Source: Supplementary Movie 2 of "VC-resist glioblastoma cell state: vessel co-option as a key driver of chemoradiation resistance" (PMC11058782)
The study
The authors use patient-derived and mouse glioblastoma cells to examine how chemoradiation and brain blood vessels relate to tumour cell state, using Nestin expression as a live marker of one state.

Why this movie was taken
It is part of the organotypic co-culture experiments. Human patient-derived MGG4 glioblastoma cells, with no drug or irradiation mentioned, were placed on a living mouse brain slice (cut at 250 µm). The cells carry GFP from a constitutive CMV promoter (green, marks tumour cells) and dTomato from a Nestin promoter (red, reports Nestin expression); overlap of green and red looks yellow to orange. Blood vessels are labelled with fluorescent lectin (grey to white). Single panel, spinning-disk confocal time-lapse, 10x objective. The methods give z-series over about 450 µm every 20 min; no clock is printed, so the interval and total duration of this file are unconfirmed. Scale bar 20 µm.

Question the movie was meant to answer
How do the position of tumour cells relative to vessels and their Nestin reporter signal behave over time in brain tissue?

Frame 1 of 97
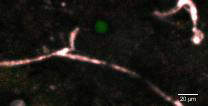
A single MGG4 glioblastoma cell sits in the brain slice near capillaries but apparently apart from them, with its Nestin reporter off or below detection. It shows GFP, which the CMV promoter drives whatever the cell's state, but no visible dTomato. The cell is rounded, about 12 µm across, with no resolvable protrusions, as expected if it was recently seeded and has not yet gripped the tissue. It lies roughly 15–20 µm from the tip of a short capillary side branch and about 30 µm from the main capillary, although a projection through depth could hide a larger gap.

Lectin binds sugars on the endothelium and its basement membrane, outlining branched tubes some 5 µm wide. The cut slice has no blood flow, so these vessels can offer adhesive matrix and endothelial signals but not circulating supply. In other work, glioma cells often crawl along vessels, and perivascular cues support stem-like states marked by Nestin, an intermediate filament protein.

The experiment asks whether this cell reaches a vessel and whether Nestin promoter activity changes before or after contact. Because dTomato must be made and mature, and then persists, its signal will lag behind the promoter. The vessels' own tint should not be read as tumour Nestin.

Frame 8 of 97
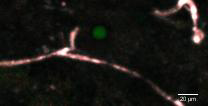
The tumour cell has shifted towards the main capillary without polarising or switching on its Nestin reporter. Its body moves about 6 µm, narrowing the apparent gap to that vessel from roughly 28 to 21 µm, and it also comes 2–3 µm closer to the side-branch tip. The capillaries hold their positions, so the whole slice has not simply drifted. Most of the displacement comes in the first half of the interval, then it slows.

If frames are 20 min apart, this is 2–3 µm per hour, at the low end of the 2–6 µm per hour reported for infiltrating glioblastoma cells in preclinical models (PMC7012982). Speed alone therefore does not separate crawling from drift. The cell stays round, with no visible leading process, so it may be settling passively on or into the tissue, or probing with protrusions too thin or dim to resolve. The direction alone does not show attraction to the vessel.

GFP remains clear and dTomato undetected, so approach without apparent contact has not yet been accompanied by detectable Nestin reporter output.

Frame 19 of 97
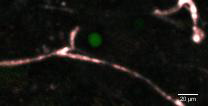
The tumour cell keeps heading for the angle between the main capillary and its side branch, but a second tumour cell comes into view already moving the same way, so the tissue layer or fluid around them may be carrying both. The first body travels about 8 µm, slowing towards the end, and the apparent gap to the main capillary falls to roughly 12–13 µm; the side branch is about as close. The vessels stay put. At an assumed 20 min per frame this is about 2 µm per hour. The cell remains round, so weak, amoeboid-like contractility or unresolved protrusions could add to its movement, but one approaching track cannot establish chemotaxis to endothelium.

Nestin reporter output stays undetectable at this closer range, with no visible contact.

The second, very faint GFP-positive body emerges near the tip of the other vessel and moves about 5 µm on a nearly parallel path, away from that tip, while the first cell covers about 6 µm. Faint lectin-labelled segments also become clearer, so a depth change could be revealing it; its distance argues against its being a daughter of the first cell.

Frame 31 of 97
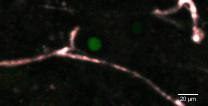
The tumour cell continues its slow approach to the main capillary in step with other cells around it, making a shared passive drift more likely than attraction to the vessel. The first cell advances by about 4–5 µm, bringing its apparent gap to that capillary down to roughly 7 µm, while the side branch remains about 13 µm away. The fainter GFP-positive body covers a similar distance in nearly the same direction, which takes it away from the tip of its own nearest vessel. A third, barely detectable round body on the far side of the main capillary, probably another tumour cell, also drifts a few micrometres roughly the same way, so it is moving away from the very capillary the first cell approaches.

The cells probably sit in a loose layer that flows or relaxes over the vessel-bearing tissue, whose capillaries remain fixed; a common guidance cue other than the nearest vessel is also possible. The two GFP-positive cells stay round, without resolved protrusions.

Nestin reporter output remains undetectable, so proximity without visible contact has not produced a measurable state change. Maturation lag could still hide recent promoter activation.

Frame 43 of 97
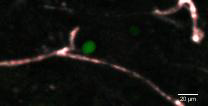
The tumour cell is now changing shape and moving in steps, so shared passive drift, which I favoured in the last note, cannot explain all its motion. It first edges toward the side branch, nearly stalls, then jumps about 3–4 µm toward the main capillary at the end. The fainter cell creeps about 4 µm over the whole interval and does not share that jump. A common drift may still carry both cells, with the first cell's own movement added to it.

The first cell's body repeatedly becomes oval and its long axis changes direction. This suggests a contractile actomyosin cortex, probably driving inefficient amoeboid-like movement, although uneven tissue or movement through depth could contribute. No lasting leading process forms.

The apparent gap is now about 3 µm to the main capillary and about 8 µm to the side branch, but contact is not resolved. Nestin reporter signal remains undetectable, so this close approach has not yet been accompanied by measurable induction.

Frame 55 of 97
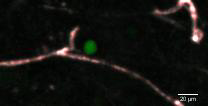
The tumour cell makes no net advance and wobbles in place beside the main capillary. It first lurches about 2–3 µm toward the vessel and seems to touch it, then pulls back, approaches more weakly and recoils again. It ends within about 1–2 µm of its starting position, still roughly 3–4 µm from the capillary. The ground gained in the last jump is kept, so the cell swings about a new position close to the vessel instead of sliding back to where it was.

Its body repeatedly elongates along changing axes and rounds up again, probably because cortical actomyosin contracts without stable adhesion or a lasting front. Dense perivascular matrix or a weak tether could also hold it there, but neither is resolved.

The second cell creeps only about 3 µm and its GFP dims by about half, though it stays detectable, while the first stays bright, so general GFP bleaching is unlikely. It may be moving out of the imaged depth, or losing GFP through damage.

The Nestin reporter remains undetectable; brief apparent contact has not produced measurable output, although maturation lag still matters.

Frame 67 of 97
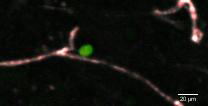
The tumour cell now stays against the main capillary, and its Nestin reporter becomes detectable for the first time. After a short approach early in the interval, the cell reaches the vessel edge and remains there in apparent contact, rocking by no more than a micrometre or two. Its base briefly broadens along the vessel, suggesting weak adhesion to perivascular matrix, then the body elongates and compacts, probably through continued cortical contraction.

dTomato rises over roughly the last four frames across the whole cell, not just where it overlaps the lectin-labelled wall. GFP also brightens, so compaction or a depth change may contribute, but dTomato relative to GFP rises about fourfold, which neither these nor bleed-through of GFP would produce.

At an assumed 20 min per frame, the first rise follows lasting contact by only about 2 hours. Given dTomato's synthesis and maturation time, the Nestin promoter may have switched on during the earlier touches, or before contact. One cell gives sequence, not proof of vessel induction.

Two other faint cells away from any visible vessel, the second cell and one on the far side of the capillary, show GFP only. They are too dim to exclude a weak reporter signal.

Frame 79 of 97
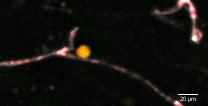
The tumour cell is now strongly Nestin reporter-positive, having accumulated dTomato steadily while staying beside the capillary. The signal climbs more than fourfold, with only small dips, while GFP rises by about 15%, so neither compaction nor a depth change accounts for it. Vessel signal falls slightly over the same time, which argues against a general gain change. Because dTomato is stable, this climb needs only sustained promoter output, not a still-accelerating promoter; endogenous Nestin protein is not measured.

The cell keeps rocking: it presses its base onto the vessel, lifts slightly with a tapered base that probably marks a weak attachment, then rounds up again. It ends about 2 µm closer to the branch point, so it is held there without spreading or crawling along the vessel.

The faint cell on the far side, whose edge lies about 20 µm from this capillary, also begins to gain dTomato: its ratio to GFP roughly triples and runs about nine frames, or 3 hours, behind the first cell. Current contact is therefore not needed for reporter output, and a slice-wide, diffusible or time-dependent cue becomes plausible. The second cell shows GFP only, but is very dim.

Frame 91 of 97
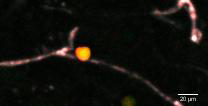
The tumour cell stays in its Nestin reporter-positive state and settles more closely against the capillary, its body now overlapping the vessel wall instead of only touching its edge. It moves about 2 µm toward the vessel, stretches across the vessel's axis, tilts toward the branch, then broadens, with a flattened side facing away from the wall. This suggests continued cortical contraction around a persistent attachment, although overlap in projection could also mean the cell lies above or below the vessel. It still neither spreads nor crawls along it.

dTomato remains strong, but display saturation may hide any further rise. GFP brightens in the centre, probably because the cell thickens there, so this does not show Nestin switching off.

The distant cell is now clearly cell-sized and carries both reporters. Both signals rise, so it is probably also coming into better view, but dTomato gains on GFP, from about 0.7 to 1.2 times its level. That relative gain points to continuing reporter output and not just to an already positive cell entering the imaged depth. With no vessel contact visible, it weakens the idea that contact is required.

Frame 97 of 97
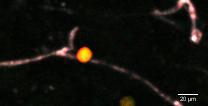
The tumour cell ends the movie held at the capillary and still Nestin reporter-positive, but it has not become a spread, vessel-crawling cell. Its body lengthens away from the wall, broadens along it, lengthens again, tilts and finally rounds up. Its centre shifts only about 1–2 µm, ending closer to the vessel. This rapid reshaping with little travel fits a contractile cortex working around a weak attachment, although no adhesion is resolved. dTomato remains strong; the brighter GFP centre after rounding probably reflects thickness.

The distant cell, about 20 µm from the nearest visible capillary, keeps gaining dTomato relative to GFP, to about 1.4 times its level, so its reporter output is probably still accumulating, although depth-dependent detection could contribute. The second cell remains faintly visible with no clear dTomato, too dim for a firm negative.

The first cell's sequence is approach, intermittent touching, lasting apparent contact, then detectable reporter. The distant cell's rise without visible contact makes a diffusible, slice-wide or time-dependent cue plausible; this movie cannot show that the vessel caused either change.

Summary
A round glioblastoma cell drifts to a brain capillary, settles against it, and becomes Nestin reporter-positive without spreading. At an assumed 20 min per frame, 97 frames span about 32 h. From frames 1 to 43 (0–14 h), the GFP-positive cell travels about 25 µm and its apparent gap to the vessel falls from about 28 to 3 µm, with dTomato undetectable. A second cell moves in parallel from the time it appears, near frame 9, and a third, barely visible at first, drifts a similar way over frames 19–67, away from the same capillary; a shared drift of tissue or fluid therefore probably carries all three. By frame 55 (18 h) the first cell has wobbled, apparently touched the vessel and recoiled, probably through cortical contraction. It stays in apparent contact from about frame 58 (19 h); dTomato is first detectable near frame 64 (21 h) and clear by frame 67 (22 h). By frame 79 (26 h) the signal is strong, and it persists to frame 97 (32 h). The lectin-labelled vessels offer matrix and endothelial signals without blood flow. dTomato must be made and mature, and then persists, so it lags promoter activation and cannot report shut-off promptly.

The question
The movie answers this partly. The main cell is away from the vessel and reporter-negative at frames 1 and 19, close and still negative at frame 55, and beside the vessel and positive at frames 67, 79 and 97. Position and reporter therefore change in the order approach, contact, then detectable signal. The movie does not show that contact causes induction: this is one cell, reporter lag could place promoter activation before contact, and projection hides true separation in depth. The third cell gains dTomato relative to GFP in frames 67–97 without visible vessel contact, about 20 µm from the nearest visible capillary. In the paper's companion co-culture movie, one cell turns reporter-positive beside a vessel while others touching it show no reporter signal, so contact does not look sufficient either. There is no vessel-free control, and endogenous Nestin protein is not measured.

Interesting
The contacting and third cells become reporter-positive within the same last third of the movie, the third about 3 hours later. This could mean a diffusible or slice-wide cue, culture time or stress; the third cell also began only about 5 µm from the capillary in projection, so an early vessel signal is possible. The second cell shows no clear dTomato but is too dim for a firm negative. Confidence is moderate. Test it by tracking many cells in three dimensions, with vessel-free regions, a promoterless dTomato control and Nestin immunostaining.

The main cell changes shape repeatedly but stays compact and does not crawl along the vessel. It may have contractile cortex but poor adhesion, or be unhealthy. I am confident of the shape changes, less so of the cause. Test with an F-actin or myosin reporter, a viability dye, and myosin or integrin inhibition.

The main cell's GFP rises about threefold over the movie while its diameter stays near 12–13 µm and the vessels dim. It could be moving into better-imaged depth, or the CMV promoter, often treated as constant, could be becoming more active. I am confident of the rise, not of the cause. dTomato rises more than tenfold relative to GFP, so depth alone does not explain the Nestin reporter. Test with depth-resolved imaging, single-reporter controls for spectral overlap, and a second constitutive marker.

